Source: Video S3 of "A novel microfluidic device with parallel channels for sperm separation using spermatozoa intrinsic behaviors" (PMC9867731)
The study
The authors build a microchip with four parallel main channels (500 µm wide), hollow obstacles along their walls, and narrow curved channels (90 µm wide, 100 µm deep) linking the hollow regions to target reservoirs. Fresh human semen, diluted 1:2 in human tubal fluid medium, is pumped through the main channels at different flow rates. They ask how sperm respond to flow and to walls.

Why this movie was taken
It is the first of two movies (S3 and S4) filmed inside a narrow curved channel, between the hollow region and the target reservoir. The channel walls are the dark lines bordered by bright edges. The light-microscope images show no fluorescent markers; no stain is mentioned. There is one panel, and the field of view differs between the first and last frames. Recording was at 30 frames per second with a Dino-Lite digital microscope at a stated 700X; the file contains many repeated frames. No clock or scale bar is visible in the supplied frames, and this movie's flow rate is not stated.

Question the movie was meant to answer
How do sperm cells move within the narrow channel, and how do their paths relate to its walls?

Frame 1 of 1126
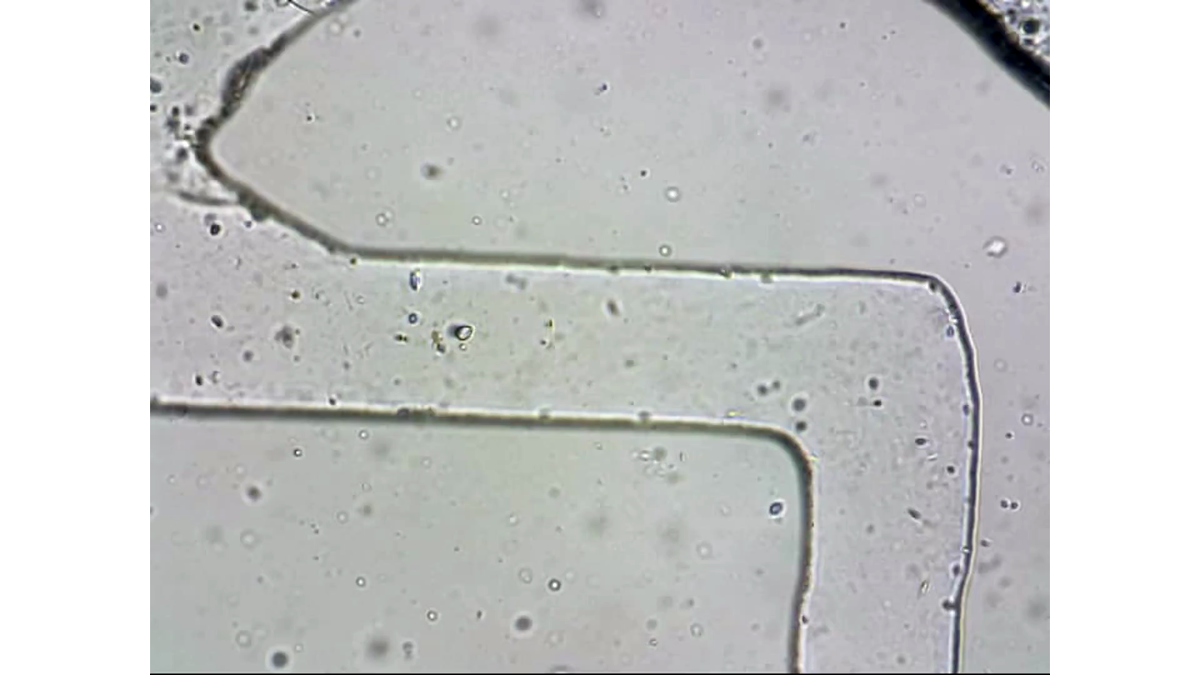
The system is a population of human sperm in diluted semen, entering a narrow side channel that probably opens from the hollow region at its flared end and turns a sharp corner on the way to the target reservoir. Each sperm carries a head about 5 µm long and a flagellum of roughly 50 µm, whose dynein-driven bending pushes it forward. At this scale viscosity dominates, so a cell stops almost at once when its tail stops beating. Other work shows that sperm gather at surfaces, because steric contact and hydrodynamics hold a swimmer there, and that they can turn upstream in shear. The movie tests whether these tendencies make sperm follow the walls and how they handle the bend.

For now, head-sized bodies lie scattered through the lumen without dense crowding, while several sit against the walls, notably along the outer wall past the corner. These could be wall-associated sperm, but adhered cells, debris or wall defects would look similar; comparable specks lie outside the channel, where no sperm should swim. The larger round bodies are probably non-sperm cells or debris. Flagella are not clearly resolved, and one frame cannot separate swimming from drift, so motility, direction and wall preference remain open.

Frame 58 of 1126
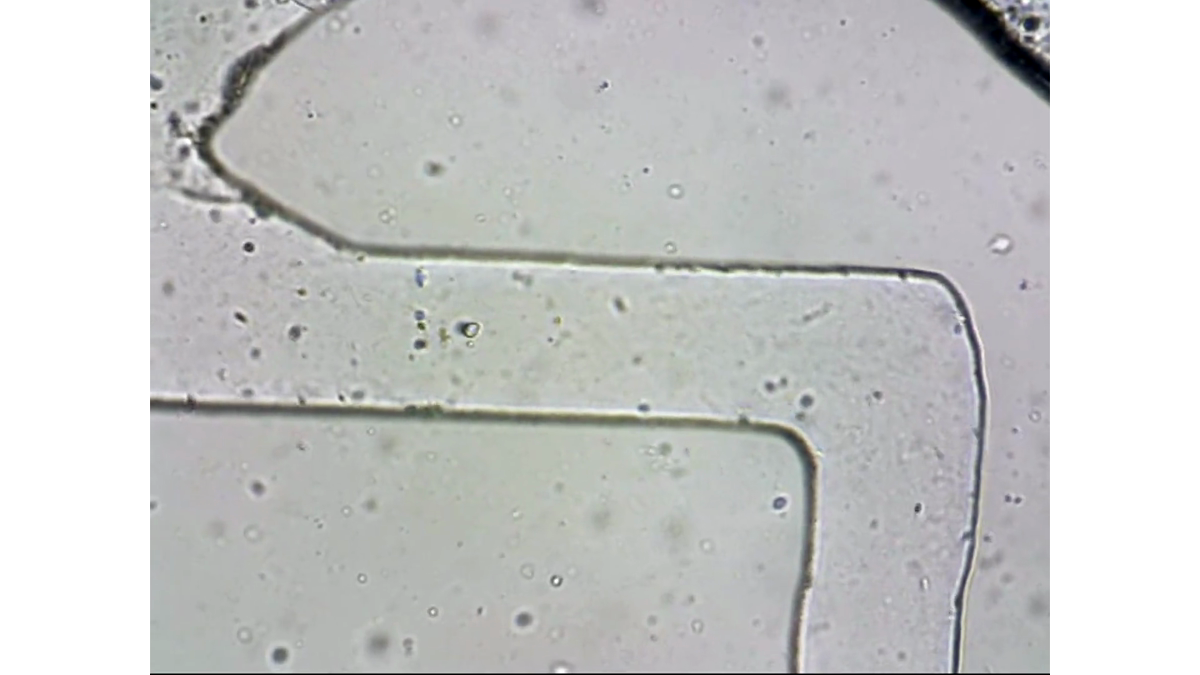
Sperm are swimming along both walls here, in opposite directions. A small body on the outer wall past the bend runs back round the outside of the corner and on toward the flared opening, covering about 130 µm in 1.9 s (roughly 70 µm/s if the channel is 90 µm wide) without leaving the wall. On the inner-side wall of the straight segment another advances the other way, toward the bend, at about 65 µm/s, and a second enters behind it from the opening. Uniform flow cannot carry cells both ways, and fluid is slowest beside walls, so flagellar propulsion is likely, although no tail is resolved. Steric contact and hydrodynamics probably hold the cells there; on the concave side of the corner the wall turns into the swimmer's path and keeps it.

In the bend, several heads stay within one small area but swing by 10-15 µm, while specks outside the channel hold still. They are probably live sperm tethered to a surface, whose beating tails turn the heads. Near the slanted wall, one dark cell moves deeper, unevenly.

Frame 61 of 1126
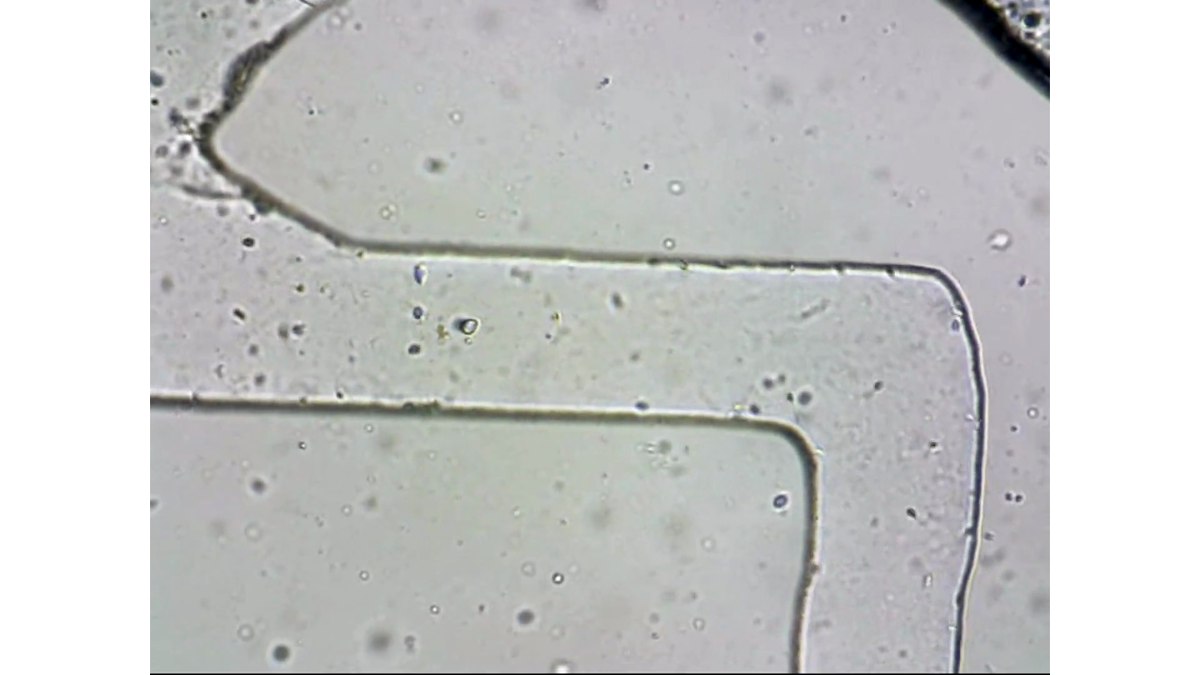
In this tenth of a second the wall swimmers keep going while resting bodies stay put. The inner-side swimmer gains about another 6 µm, close to its earlier speed, and reaches the place where its wall begins to curve away into the bend. That is a test of what holds it: in another human-sperm device without flow, cells left a wall where it turned sharply away from them [PMC8443654], as expected if they are pressed to the wall only while swimming along or into it.

Past the corner, a small body shifts roughly a head length along the inner-side wall back toward the bend, another candidate wall-follower moving against the first. Near the opening, the dark cell and its elongated neighbour hardly move, so their earlier advance was not steady drift. The lowest body of the stationary cluster shifts about a head length; a tethered cell swinging would look the same. Tails remain unresolved.

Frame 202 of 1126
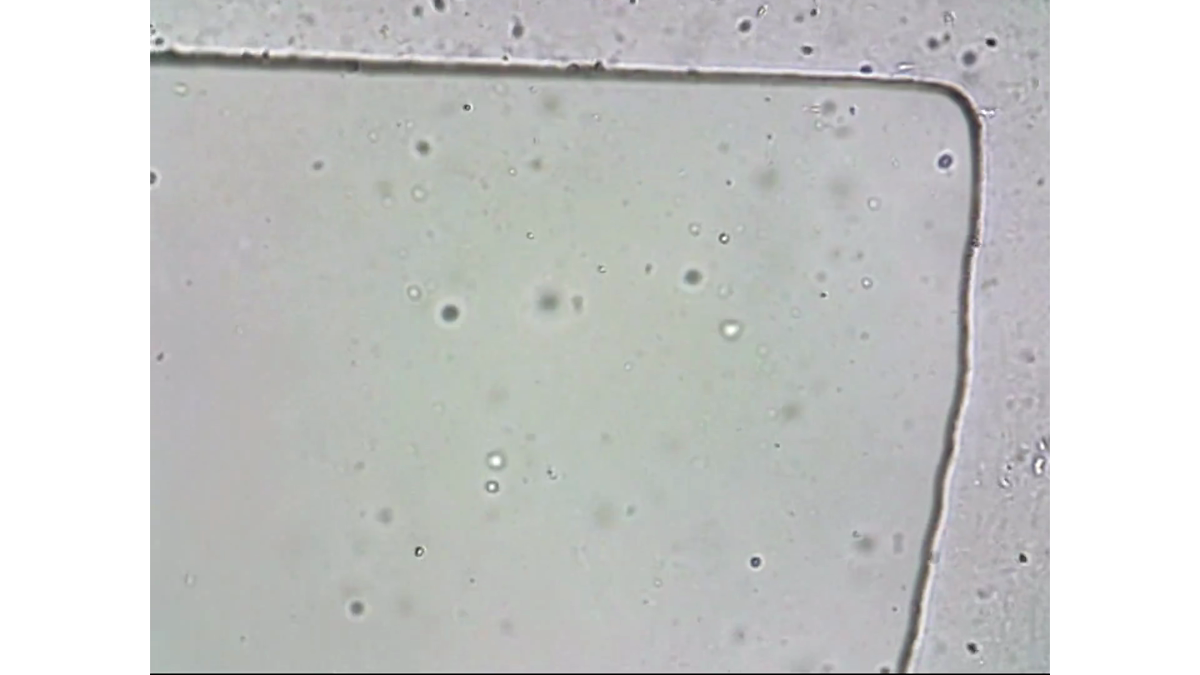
Sperm now travel along both walls of the straight segment, and at the bend one shows how a wall lets go. The inner-side swimmer goes straight on where its wall curves away, crosses about 100 µm of lumen in 1.6 s (roughly 65 µm/s) and reaches the outer wall. A convex corner therefore released it, as expected if contact lasts only while the wall lies in its path. Other cells follow the inner-side wall from the opening toward the bend at about 60 µm/s, one for at least 120 µm. On the outer wall cells run the other way, toward the opening, at 35-50 µm/s, and past the bend one comes back along the inner-side wall at about 40 µm/s. Another leaves the inner-side wall with no corner there and crosses the lumen. One shared current cannot do this, so these are very probably swimming sperm.

Heads in the bend keep swinging about fixed points, which fits tethered, beating cells. The elongated cell near the opening only creeps deeper, at about 10 µm/s, so it may be drifting or weakly motile. Several bodies on the inner-side wall never move: adhered cells or wall defects.

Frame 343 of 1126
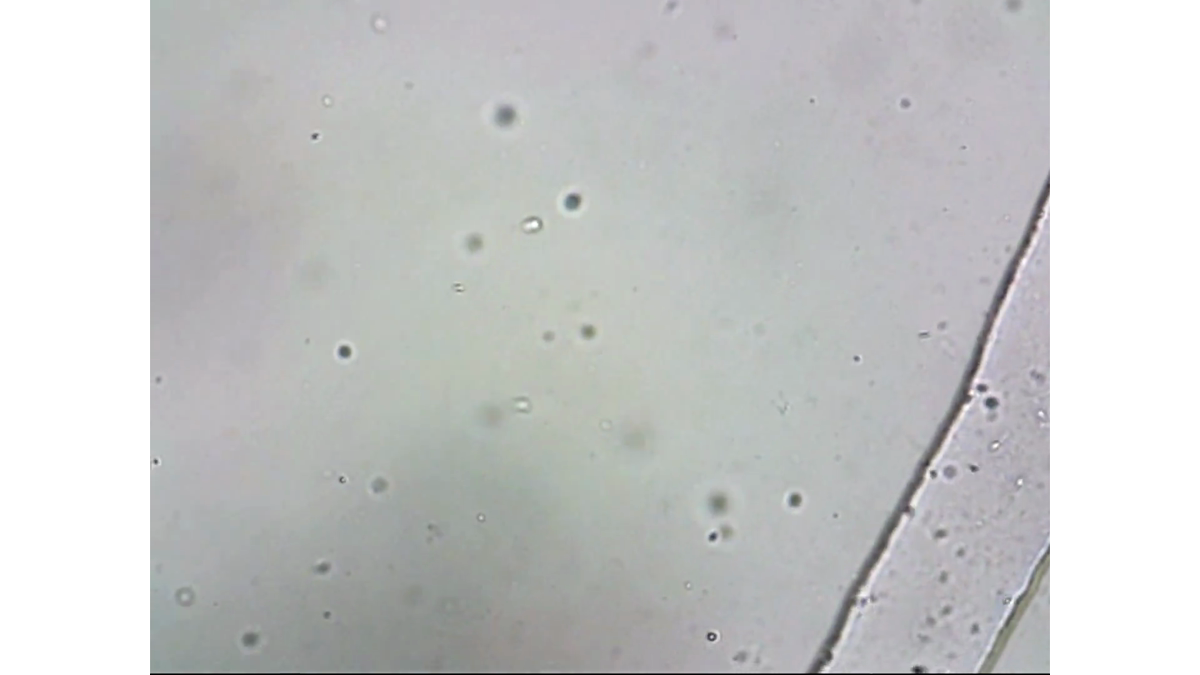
Several sperm swim through the curved channel here, in opposite directions, while most other bodies hold their places. In about a second one cell goes from mid-channel toward the reservoir and the outer wall at roughly 60 µm/s, and another crosses about 60 µm to the outer wall and stops there. A third starts beside the outer wall and heads back toward the opening at about 40-45 µm/s for 2 s, slanting across the lumen to the inner wall. Laminar flow would carry passive cells roughly parallel to the walls, so slanting both ways across it fits flagellar propulsion, although no tail is resolved. Earlier, past the bend, a small body also appears to run along the inner wall toward the opening before it stops.

A small cluster touching the inner-side wall keeps its place, fitting adhered or immotile cells, so touching a wall and following it remain different things. Cells on the floor or ceiling would look mid-channel, and round bodies outside the channel show that shape alone cannot identify sperm.

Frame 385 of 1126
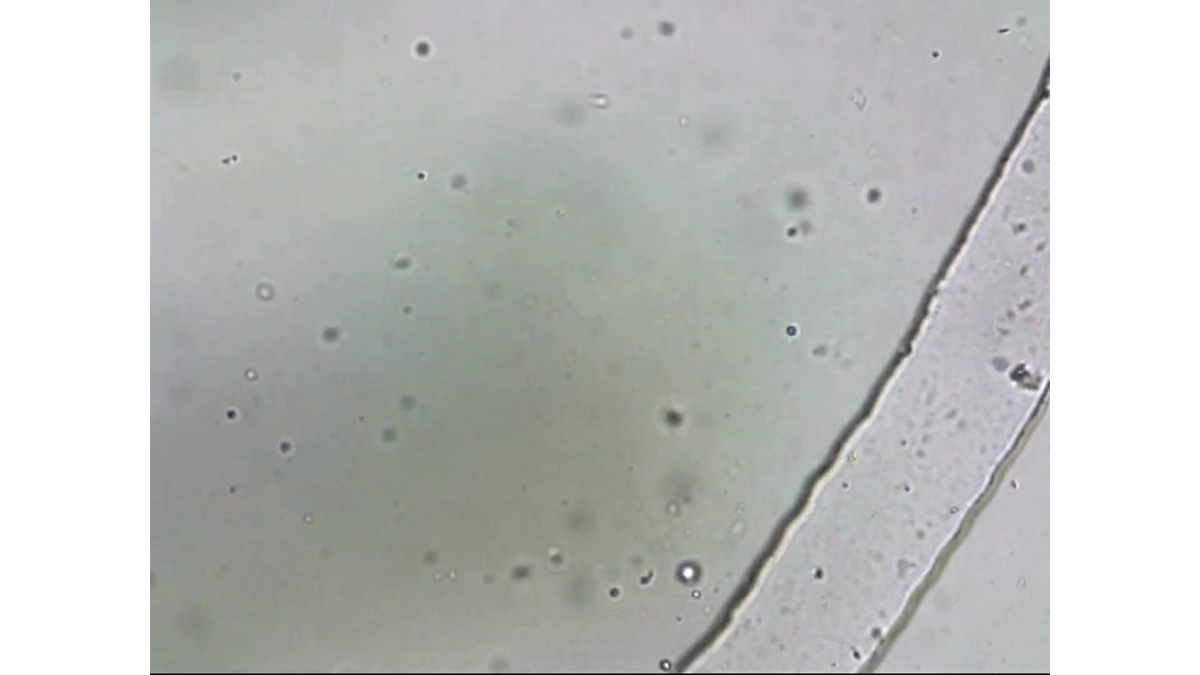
Most cells in this stretch hold position, but a few swim past them toward the opening. Beside the dark clump near the outer wall, a small dark cell leaves the group and covers about 45 µm in 0.7 s, roughly 60 µm/s, heading back toward the opening and outward to the wall. Along the inner wall, at least two small bodies also run toward the opening, at about 40-60 µm/s, staying against the wall for about a second. Such speeds are within the range of progressively motile human sperm, so they are probably wall-following sperm, held by contact and hydrodynamics.

Their shared direction alone could be a weak current, but the clump and at least five bodies between the walls keep their spacing for about 1.4 s, so any current does not dislodge them. Those resting bodies are probably immotile, adhered to the floor or ceiling, or not sperm; the clump fits agglutinated cells or debris. Further along, small, partly elongated bodies lie loosely grouped across mid-channel. Tails remain unresolved.

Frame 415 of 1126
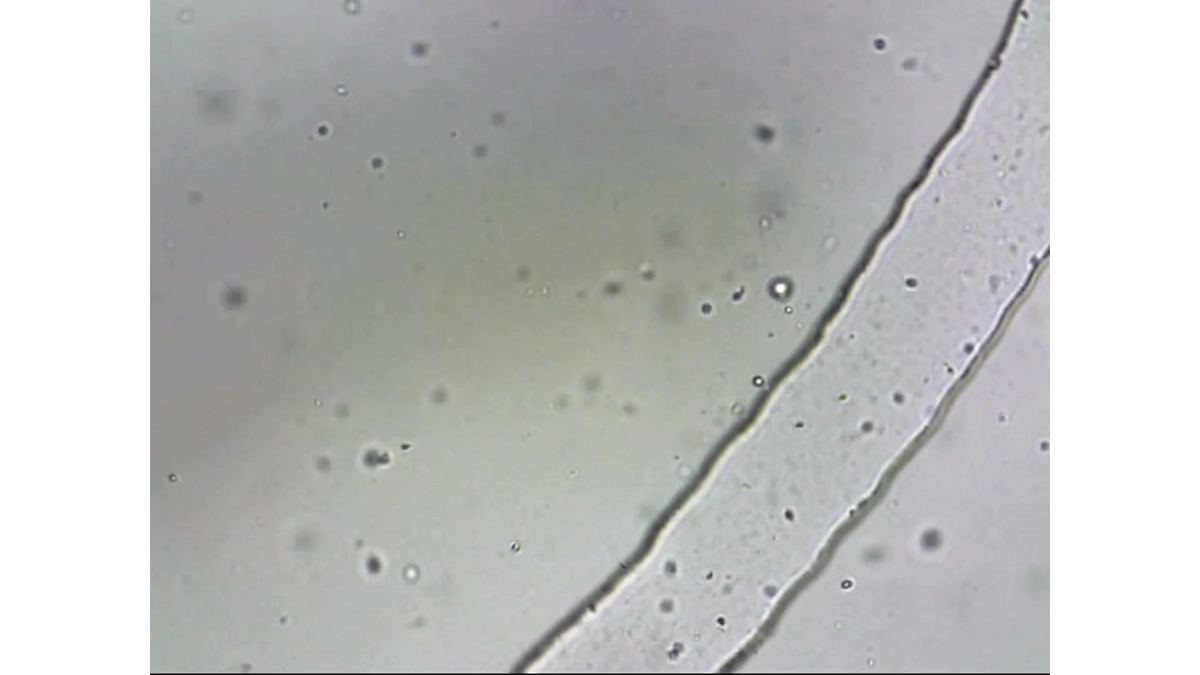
Most cells here stay put while the view slides about two channel widths further along the curve, but at least one small body follows the outer wall. It runs toward the opening at about 60 µm/s for some 50 µm and stays against the wall. That is well above the 25 µm/s usually taken as rapid progressive swimming in human sperm, so it is probably a wall-following sperm, although its tail is unresolved and a weak current cannot be excluded from one direction alone.

Over about 1 s, a dark mid-channel body, a pair next to the outer wall and a paler patch beside them keep their spacing to within about a head length and move with the fixed specks outside. The small elongated bodies further back also hold their loose grouping, so if they are sperm, they are probably immotile or stuck. More bodies enter view across the whole width. Resting against a wall without advance fits adhesion or settling; the moving cell shows the other kind of wall contact.

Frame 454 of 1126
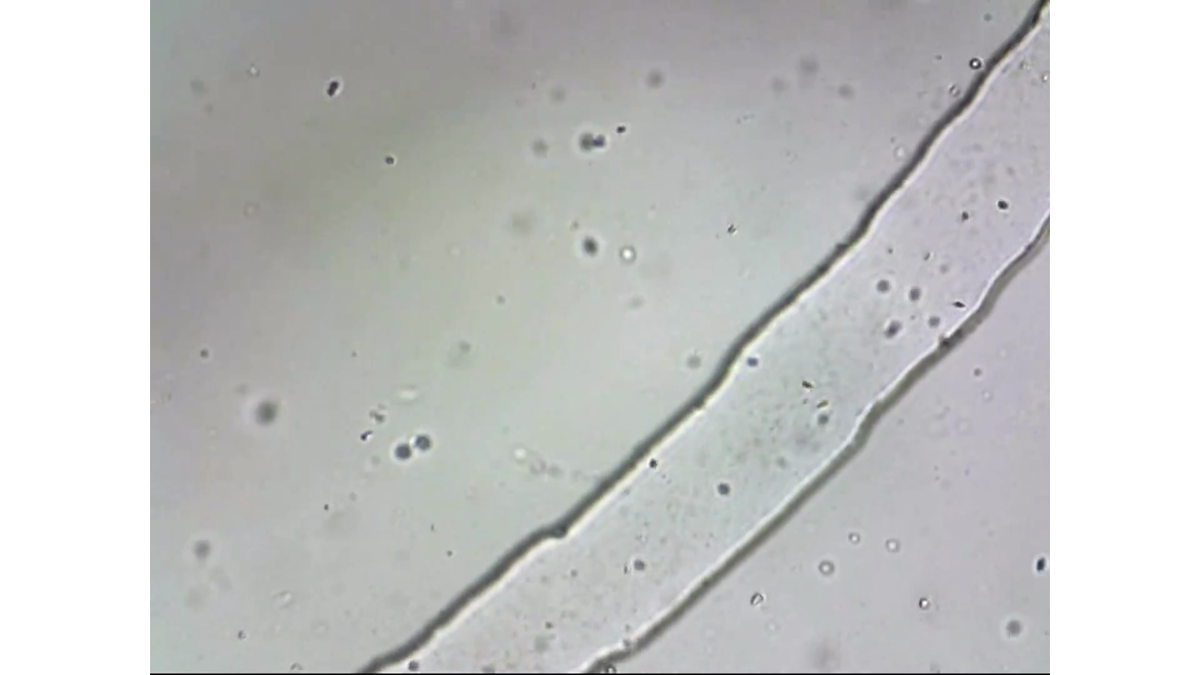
Some cells move independently here, both along a wall and across the lumen, while others stay anchored. A small cell follows the inner wall back toward the opening for about 1.3 s, gaining some 55-60 µm (roughly 40 µm/s) without leaving the wall, so it is a good candidate for a wall-following sperm. Meanwhile a small round cell crosses from mid-channel toward the outer wall at tens of micrometres per second, taking 90 µm as the channel width, and another, starting nearer that wall, shifts inward. Their differing directions argue against one shared flow, so flagellar propulsion is probable, although no tail is resolved and lookalike cells could be confused where they converge.

The round bodies and pairs that keep their spacing to the fixed specks outside fit adhered, settled or non-sperm cells. The crossing cell shows how a sperm can come to a wall: it swims until it meets one. It does not clearly advance along that wall before the view moves on.

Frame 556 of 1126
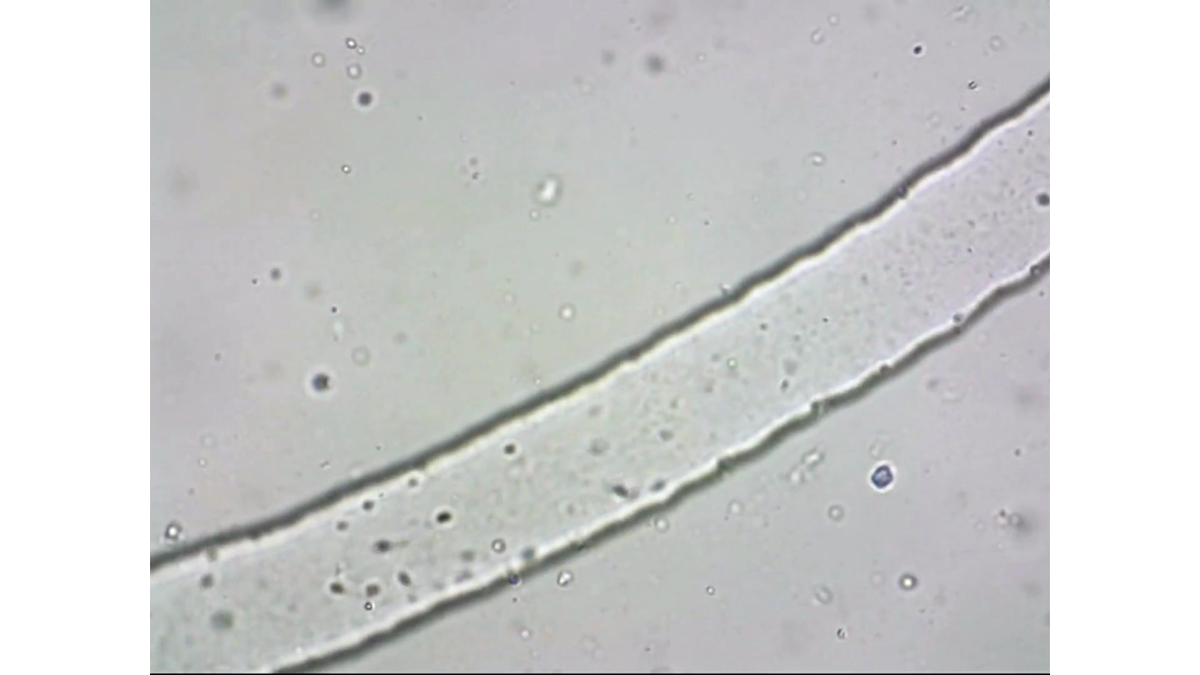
Sperm run in both directions along the outer wall here while neighbours stay anchored. At least two small cells follow it toward the reservoir at about 70 µm/s, one for more than 100 µm in 1.5 s. On the same wall another arrives from mid-lumen, meets it at a shallow angle, and then follows it the opposite way, toward the opening, at about 45 µm/s. A current cannot carry cells both ways along one wall, so these are very probably swimming sperm held by steric contact and hydrodynamics, although no tail is resolved.

Near the inner wall, a small round body moves toward the opening at about 50 µm/s for nearly 2 s, and a paler, out-of-focus body follows a parallel path nearer mid-channel; with the outer-wall traffic going both ways, swimming explains these more simply than flow. One dark mid-channel cell stays put for almost 3 s. Further toward the reservoir, a loose group of dark, partly elongated bodies also largely keeps its spacing, fitting immotile or surface-attached cells.

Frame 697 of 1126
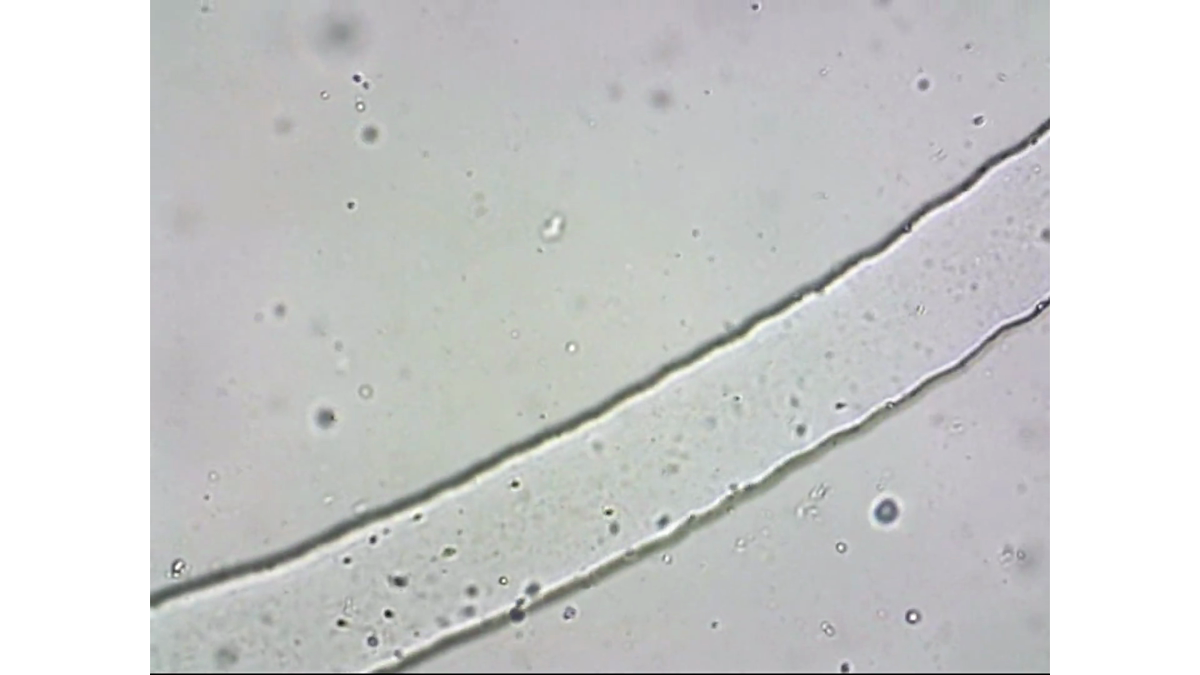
Wall-following is now the main movement in this stretch. On the outer wall, one small cell advances about 120 µm toward the reservoir at roughly 75 µm/s while another runs toward the opening at about 50 µm/s, and they pass each other on the same wall. On the inner wall, two cells run toward the opening, 70-80 µm each, at about 45-70 µm/s. Movement both ways along one wall rules out a single current, so flagellar propulsion is very probable; a flow reversal cannot explain cells that move oppositely at the same moment. Wall contact is not permanent: another cell starts beside the outer wall and drifts about 20 µm away from it over 1.7 s while it heads toward the opening at about 40 µm/s.

About ten bodies keep their places within about a head length for nearly 5 s, including one against the outer wall, so they are probably immotile or adhered. Extra bodies appear among them and leave, which fits swimmers passing through. The focus change near the end then hides tracks, and tails remain unresolved.

